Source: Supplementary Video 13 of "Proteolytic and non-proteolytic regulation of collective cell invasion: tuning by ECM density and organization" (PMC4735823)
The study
The authors use a computer model to ask how cell–cell adhesion, secretion of matrix-degrading enzymes (MMPs), and matrix density and organization affect invasion by single cells and by groups. They compare some of the model results with live human breast cancer cells (MCF-7).

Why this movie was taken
It is one of two example movies of the sandwich gel assay. MCF-7 cells are plated on collagen-coated glass and overlaid with a 3D collagen I gel. Two plating densities were used, 5,000 and 25,000 cells per cm², to favour single cells or groups; this is probably the lower one, but the file does not say. Collagen concentration (0.5, 1 or 2 mg/ml) is not given, nor is any drug mentioned. Single-panel inverted phase contrast, 20× magnification, no fluorescent marker. The methods state 12 h at 20 min intervals, but the 73 frames do not fit this, so the interval is uncertain. No clock or scale bar is visible.

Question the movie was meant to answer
How do MCF-7 cells between two collagen layers behave over hours: do they move, how far, and alone or together?

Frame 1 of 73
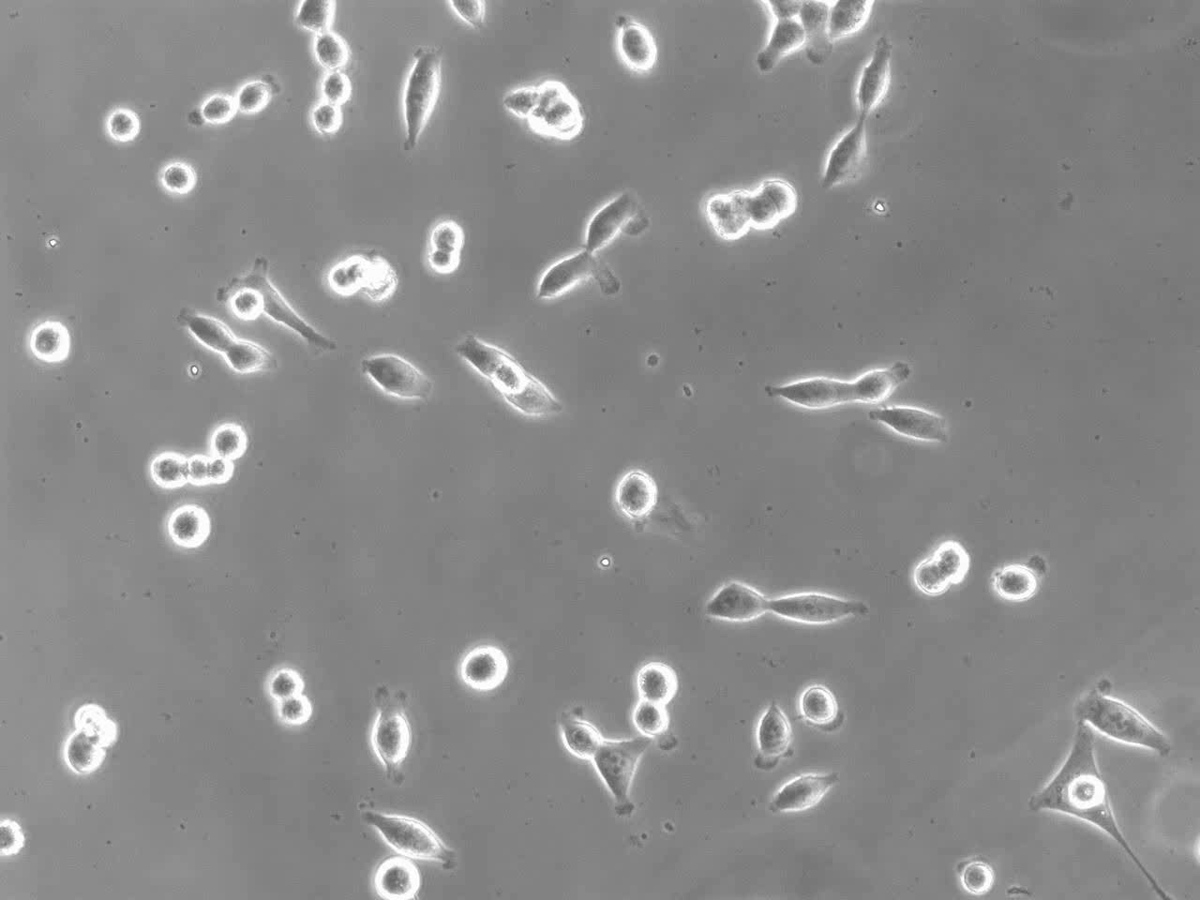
These MCF-7 cells sit between a collagen-coated glass surface and a collagen I gel, so they can grip matrix from below and above. In other work, MCF-7 cells keep a luminal epithelial character: E-cadherin couples neighbours through their actin cortices, integrins such as α2β1 bind collagen, and they make little or none of the membrane-anchored collagenase MT1-MMP (PMC4638154), which helps explain their weak invasiveness. To move, a cell must push out an actin-driven protrusion, anchor it to collagen and pull its body forward, against the hold of its neighbours and the gel's pores. The experiment asks whether traction or cell–cell adhesion wins, and so whether cells travel alone or together.

The population is sparse and only partly spread. Many cells are still round, their thick bodies giving bright phase halos; some of these already hold small dark protrusions, so being round does not prove that they lack grip, and a few may be rounded for mitosis or dying. Others have flattened into spindles with small, blunt, dark protrusions at their tips, and a few have spread widely, one drawing out a long, thin process. Many cells already touch in pairs, short chains or small clumps; the pairs could be recent daughters or cells that met and adhered. A single frame cannot show which are moving.

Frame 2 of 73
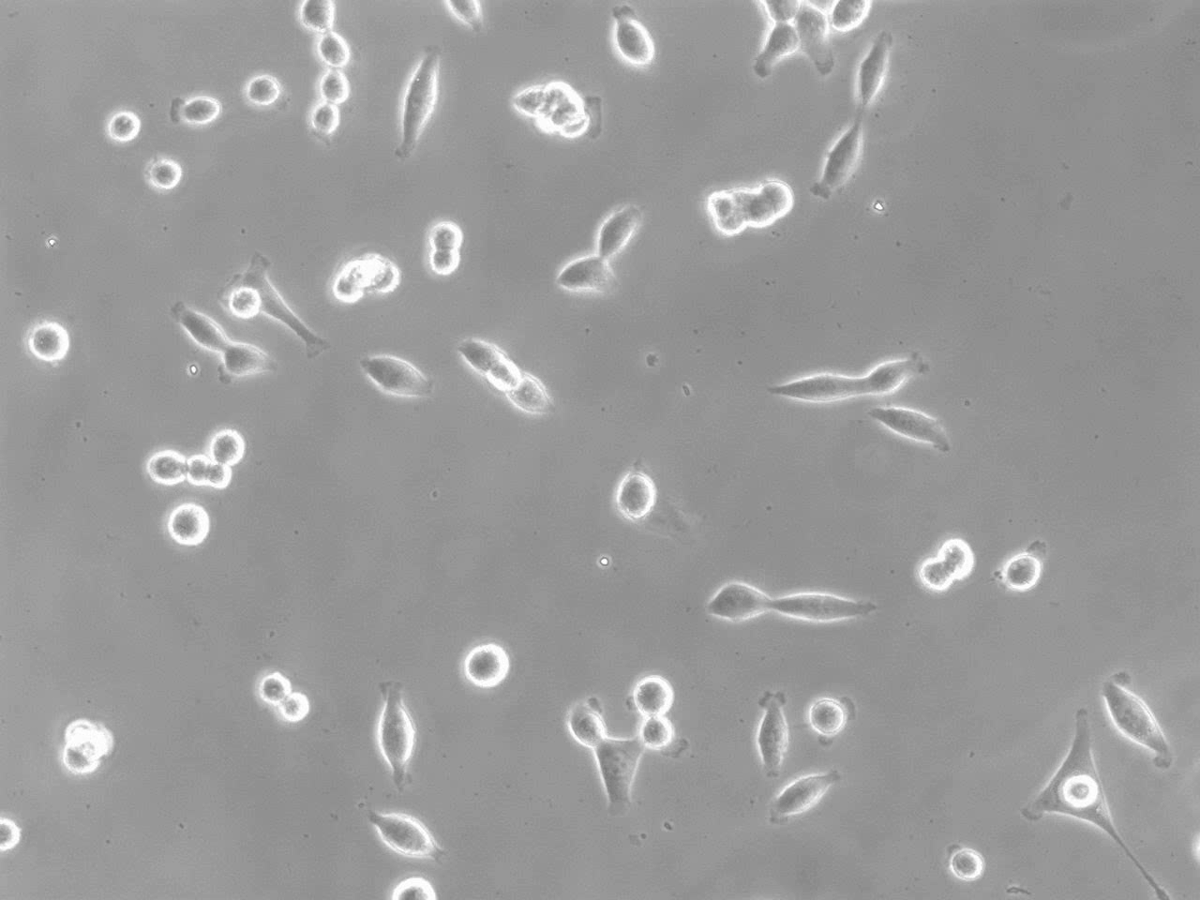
Some cells now pull free of their neighbours, so at these contacts traction exceeds adhesion, at least locally. In the upper left, two rounded cells that had touched, each with a small protrusion at its outer end, move apart into singles. The one on the outside keeps its dark, blunt protrusion in front, so a rounded body does not necessarily mean weak grip. Beside the large spread cell at lower right, a spindle-shaped neighbour also shifts away and opens a gap. Each probably anchors its leading protrusion through integrins while actomyosin pulls the body, loading the cadherin junction until it gives way.

Elsewhere cohesion holds. In the upper central pair, the lower cell shifts toward its earlier side protrusion, which is no longer distinct, yet stays joined to its partner. A clump near the top puts out a broad new protrusion without coming apart. Most displacements are under one cell length, so it is too early to call them sustained migration.

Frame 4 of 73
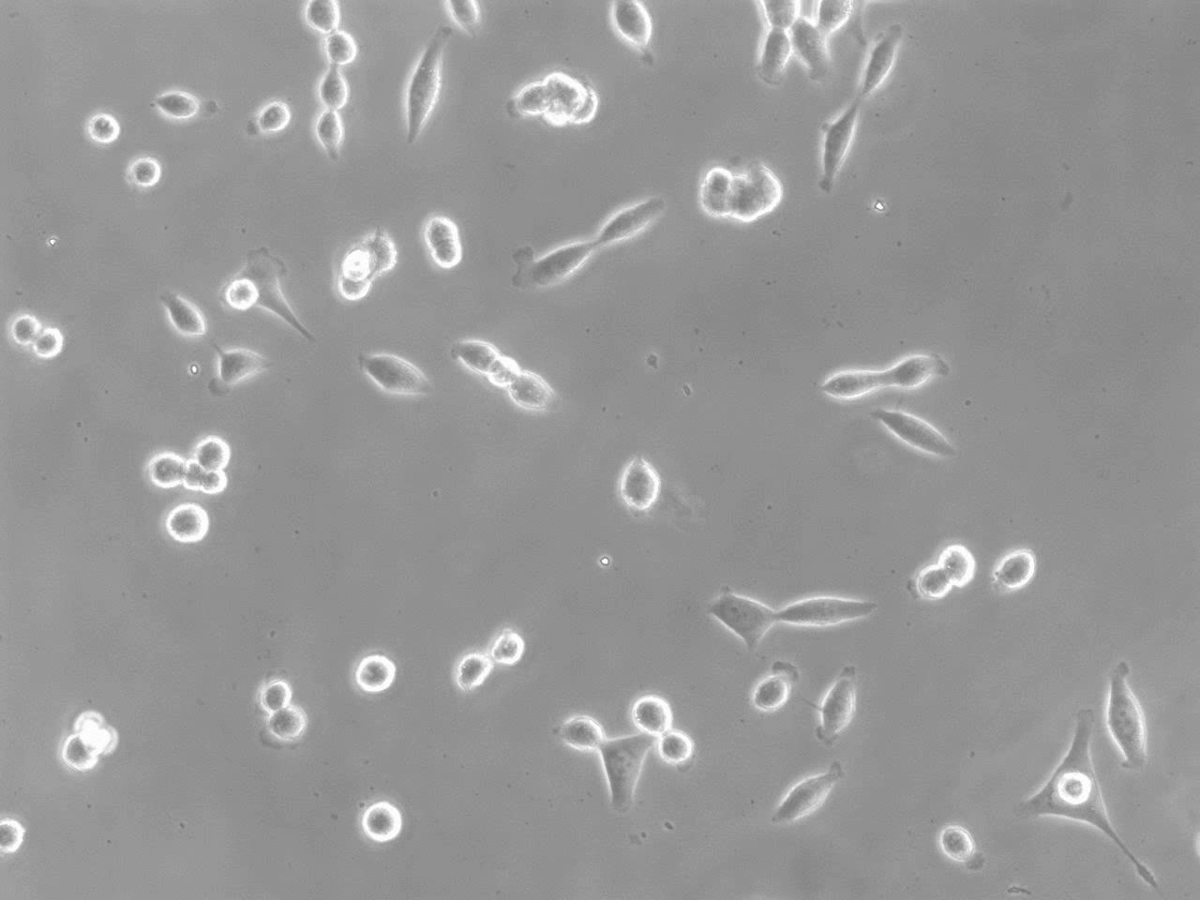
Cells are now dividing as well as moving. At the left edge a large, round single cell becomes two smaller touching cells, and the large round cell in the lower middle does the same slightly later. Both were therefore probably in mitosis, which shows that some rounded cells are mitotic and that some pairs are sisters rather than cells that met. Two spindles in the lower left apparently round up and stay round, probably as cortical tension rises and adhesions loosen for mitosis, though only division would confirm it.

Other shape changes look motile. Left of the large spread cell, one spindle shortens while keeping a dark protrusion, and its round neighbour elongates. The upper central pair stretches in opposite directions but stays joined by a narrow neck, so its junction still bears the pull. On the left, below the smaller spread cell, a pair pulls apart until only a fine thread, probably a membrane tether, still links the two bodies. On the right, a joined pair draws in its long tail as it shifts outward, suggesting rear release with the contact intact.

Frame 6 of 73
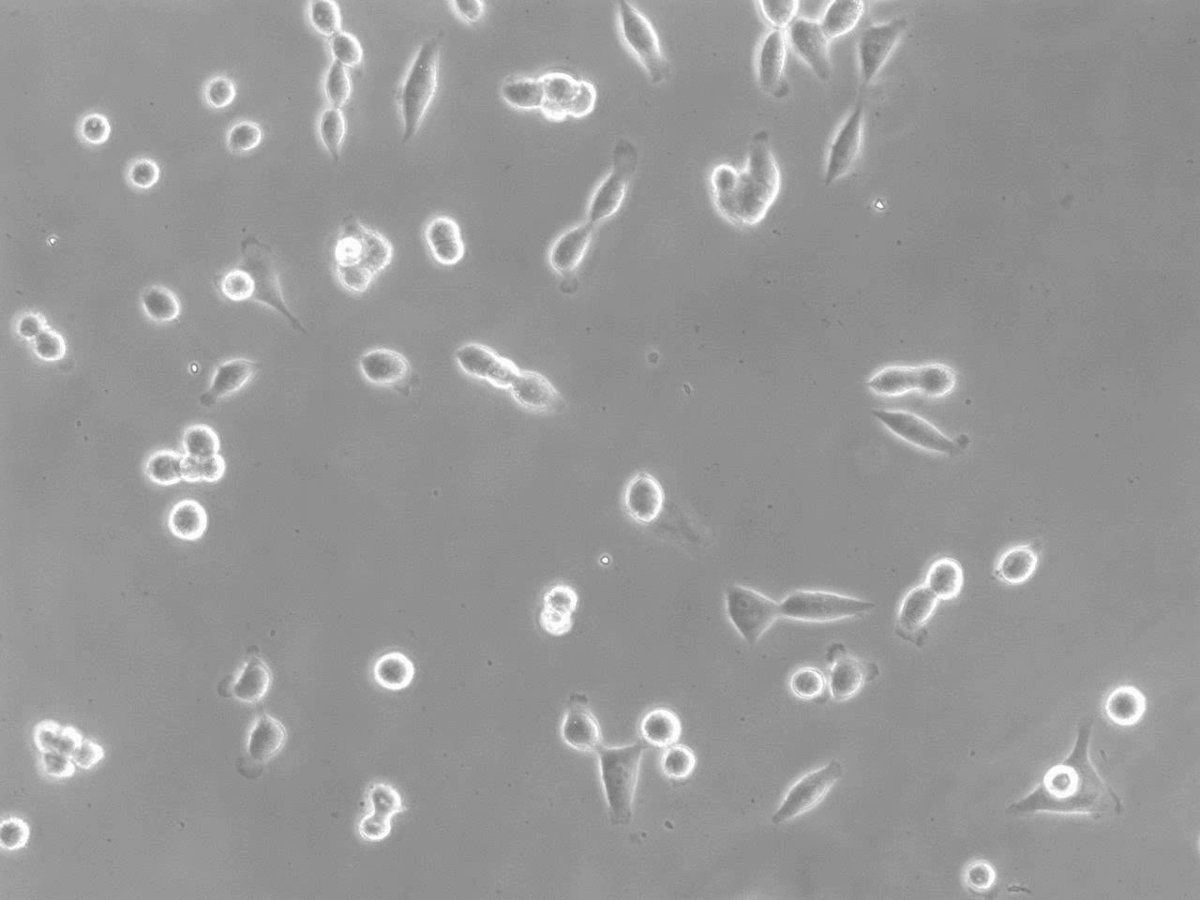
Contacts are turning over rather than simply breaking. Lower right of centre, a single cell with a blunt protrusion meets its neighbour and stays beside it, whereas the lower-left pair stretches, each cell protruding at its outer end, until at most a thin contact remains. Joined cells also travel. Below centre, the two sisters from the recent division move about two cell diameters and compact without separating, and the joined pair at right, its tail now drawn in, keeps moving outward behind a blunt front protrusion. The upper central pair shortens and swings around its narrow neck, each cell with a protrusion at its free end, so the junction survives a change in pull direction.

One of the two rounded lower-left cells becomes a two-lobed pair, which supports mitosis for that cell; the other remains round. Beside the large spread cell at lower right, a spindle rounds up quickly, perhaps entering mitosis too. The spread cell itself abruptly pulls in its long tail after holding it, probably because tension detached its distal adhesion, yet its body hardly advances: retraction alone is not migration.

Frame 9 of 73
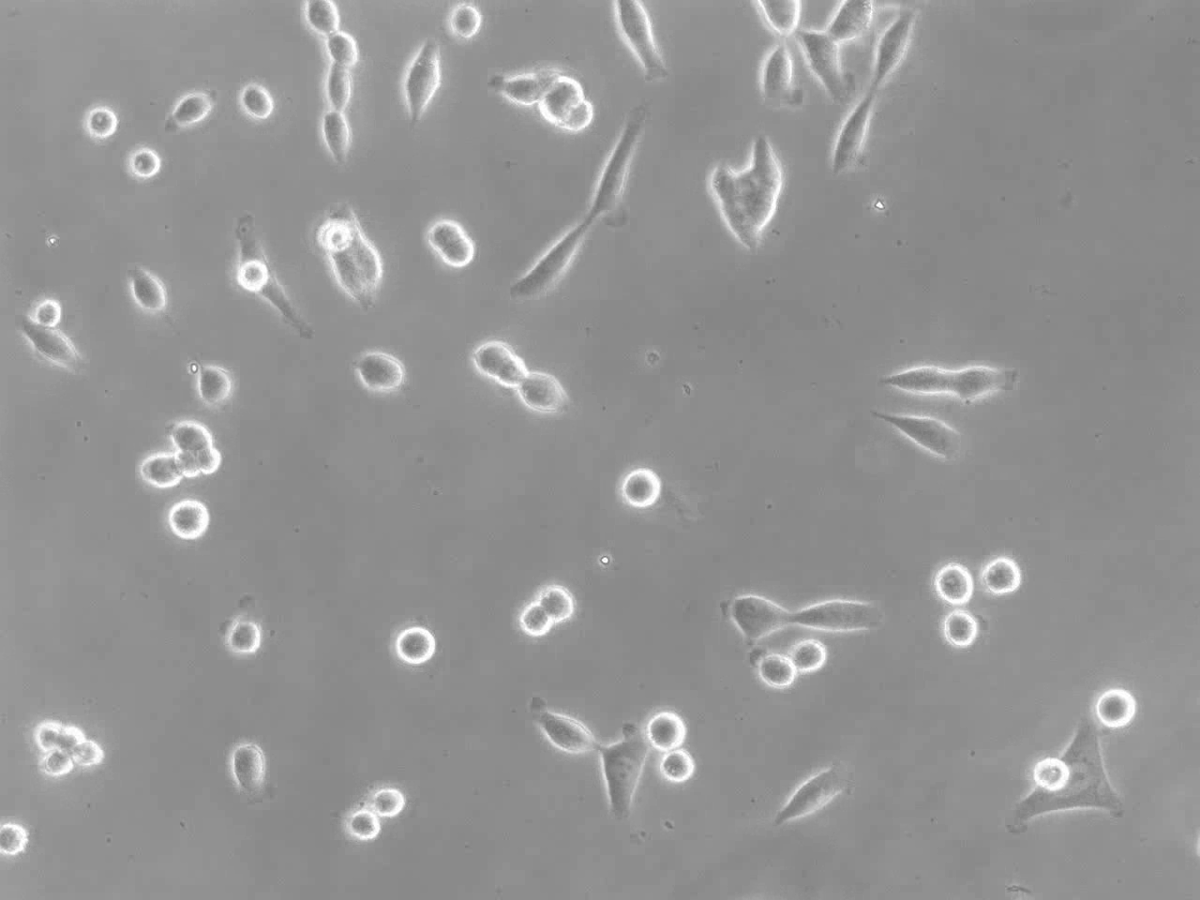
The cells at the two ends of a pair now load their shared junction differently, and so pairs meet different fates. The lower-left pair draws its contact into a thread that then breaks; each cell shortens toward its outer end, as expected if the thread bore tension between two anchored cells. The upper central pair pulls out far longer yet keeps its neck, probably because cadherin junctions there are stronger. A rounded pair at right parts differently: its lower cell withdraws its protrusion and rounds up like its partner before a gap appears, so weakening contact may matter more than strong pulling.

Cohesion also supports movement. The joined pair above them pushes its front outward and lengthens without parting. The pair below the joined spindles at lower right of centre travels about one cell diameter together until its leading protrusion reaches them. The clump at upper right of centre flattens into a smoother, more continuous group.

The lower-left two-lobed cell resolves into two round cells, strengthening the case for division, and one left-edge sister respreads into a spindle. The other rounded lower-left cell shifts but remains undivided.

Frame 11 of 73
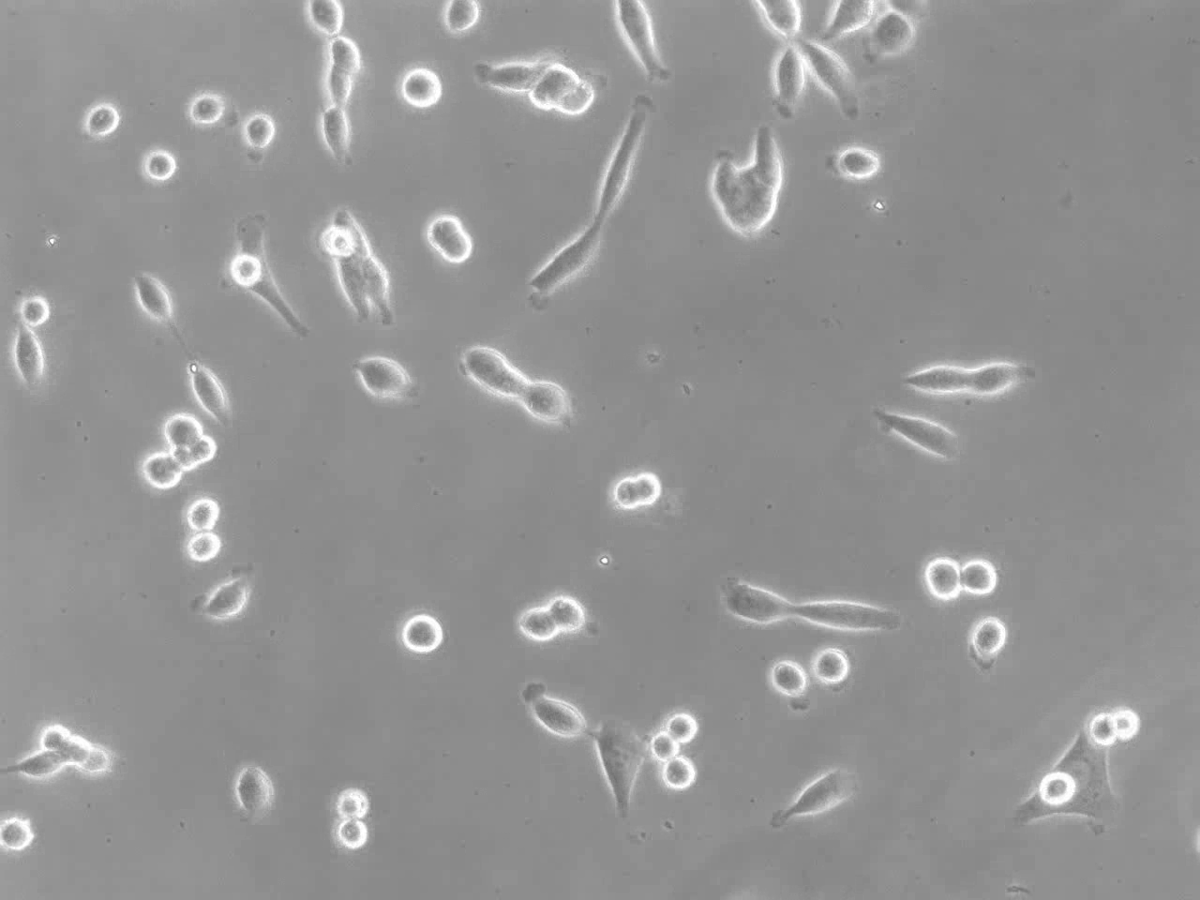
Several rounded cells now complete division, so part of the round population is mitotic rather than weakly attached. Four clearly split in two: one below the left-hand clump, one near the centre, one beside the lower triangular cell and one at the tip of the large spread cell. The last is apparently the spindle seen rounding up earlier, about four frames before it split, which supports mitotic entry. An upper-left spindle also rounds up abruptly, probably for mitosis, while the single lower-left round cell remains undivided.

Contacts still turn over. At upper right, a long pair's thin junction breaks; both cells shorten and the lower one rounds up, as expected if actomyosin tension was stretching them. The pair that had reached the joined spindles separates: one partner elongates away from them, then both end as singles. In the right-hand trio, two cells touch while the third moves off behind a fresh protrusion. The upper central pair bends at its neck and straightens again without parting, so that junction still tolerates a change in the direction of load.

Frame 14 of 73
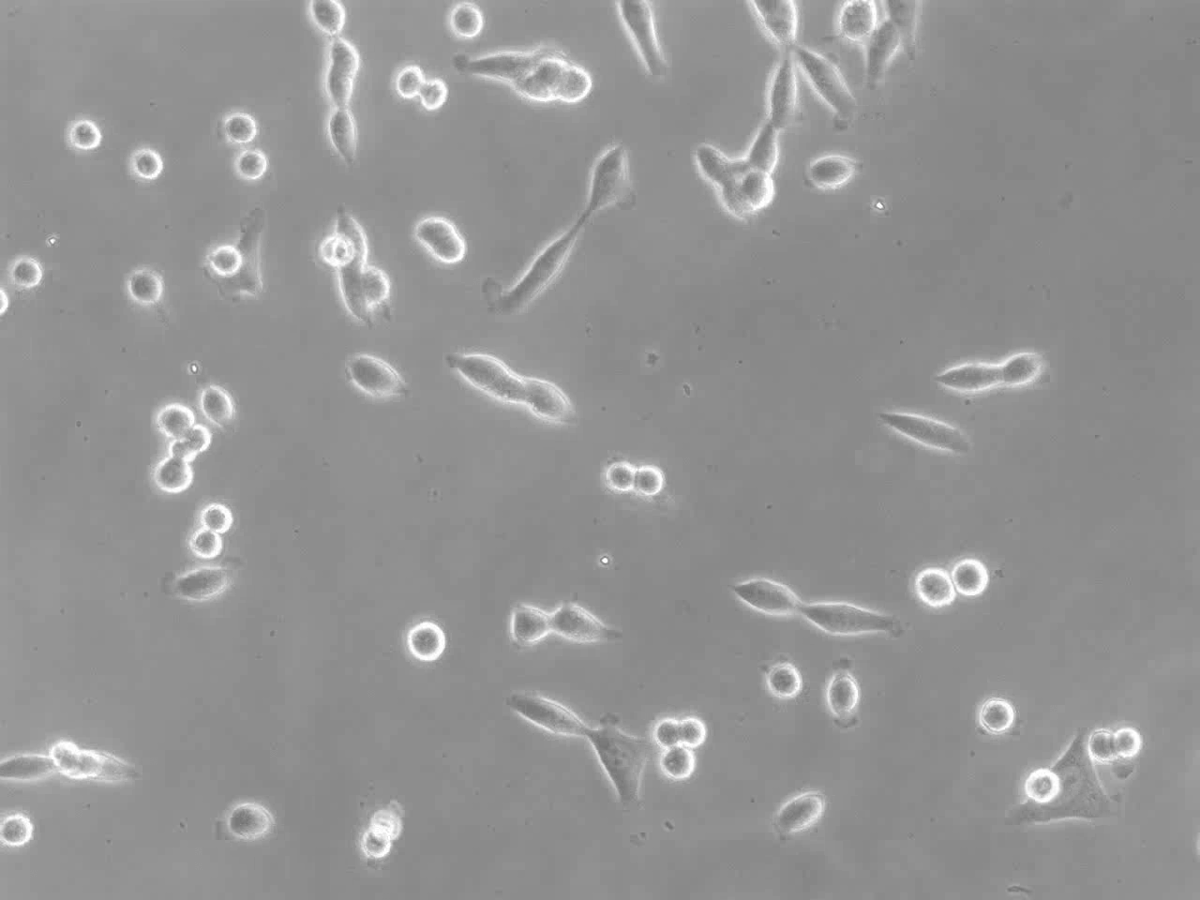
Protrusion stability now seems to determine how far a single cell travels. A round cell at right keeps its blunt protrusion on one side and moves about two diameters that way, whereas two neighbouring singles keep re-forming protrusions on different sides and gain little ground, probably because their front–rear polarity is unstable. Some rounded cells are therefore motile rather than mitotic. The round cell beside the upper clump does divide, abruptly, about four frames after it rounded up.

Groups also join. Near the top right, a clump's protrusion and the spindle above meet and form a junction; the clump then draws out into a chain of distinguishable cells. In the upper central pair, the lower cell extends outward before its partner's far end recoils toward the intact neck, as expected if the trailing adhesion fails before the cell–cell junction.

Weaker links fail: on the left, the thread between two spindles disappears as both shorten, and at the left edge a spindle leaves its round neighbour.

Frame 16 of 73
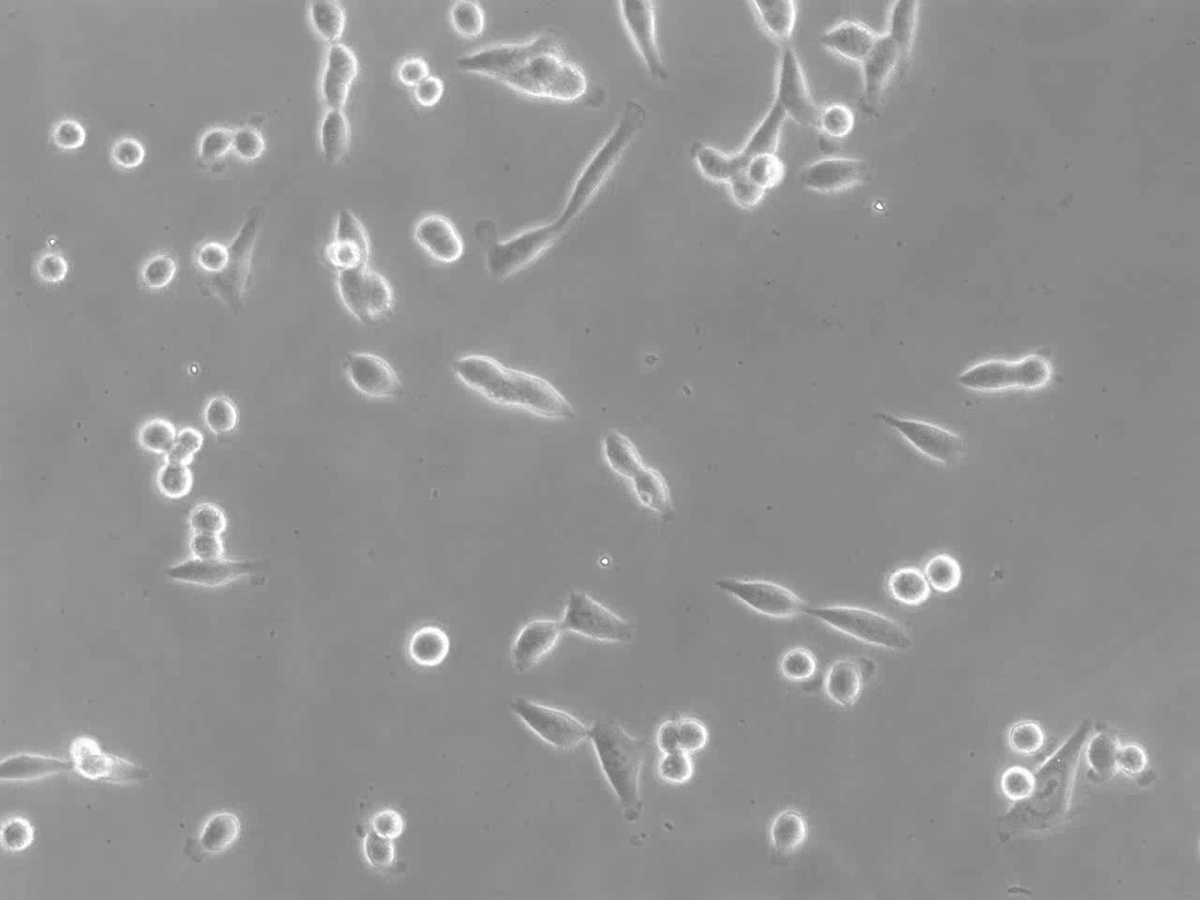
Daughter cells regain grip on collagen without losing each other. Near the centre, the two round, probably sister cells stretch into joined spindles in one frame interval and swing their shared axis diagonally. Respreading probably follows the drop in mitotic cortical tension and renewed integrin adhesion; their junction persists. Beside the large spread cell, one member of the rounded pair also flattens while still touching its partner.

The spread cell itself narrows as its broad edge beside that pair draws in, probably by losing adhesions under actomyosin tension. Again it gains little ground.

In the upper-right chain, one spindle detaches, then shortens and rounds up. This could be mitotic entry or motile reshaping; a small dark protrusion beside it leaves that open. In the upper central pair, the upper cell extends outward first, then its body lengthens as its partner shortens, with the neck intact. The two bright round cells at right shift together by less than a diameter without visible leading protrusions, so their propulsion is unclear.

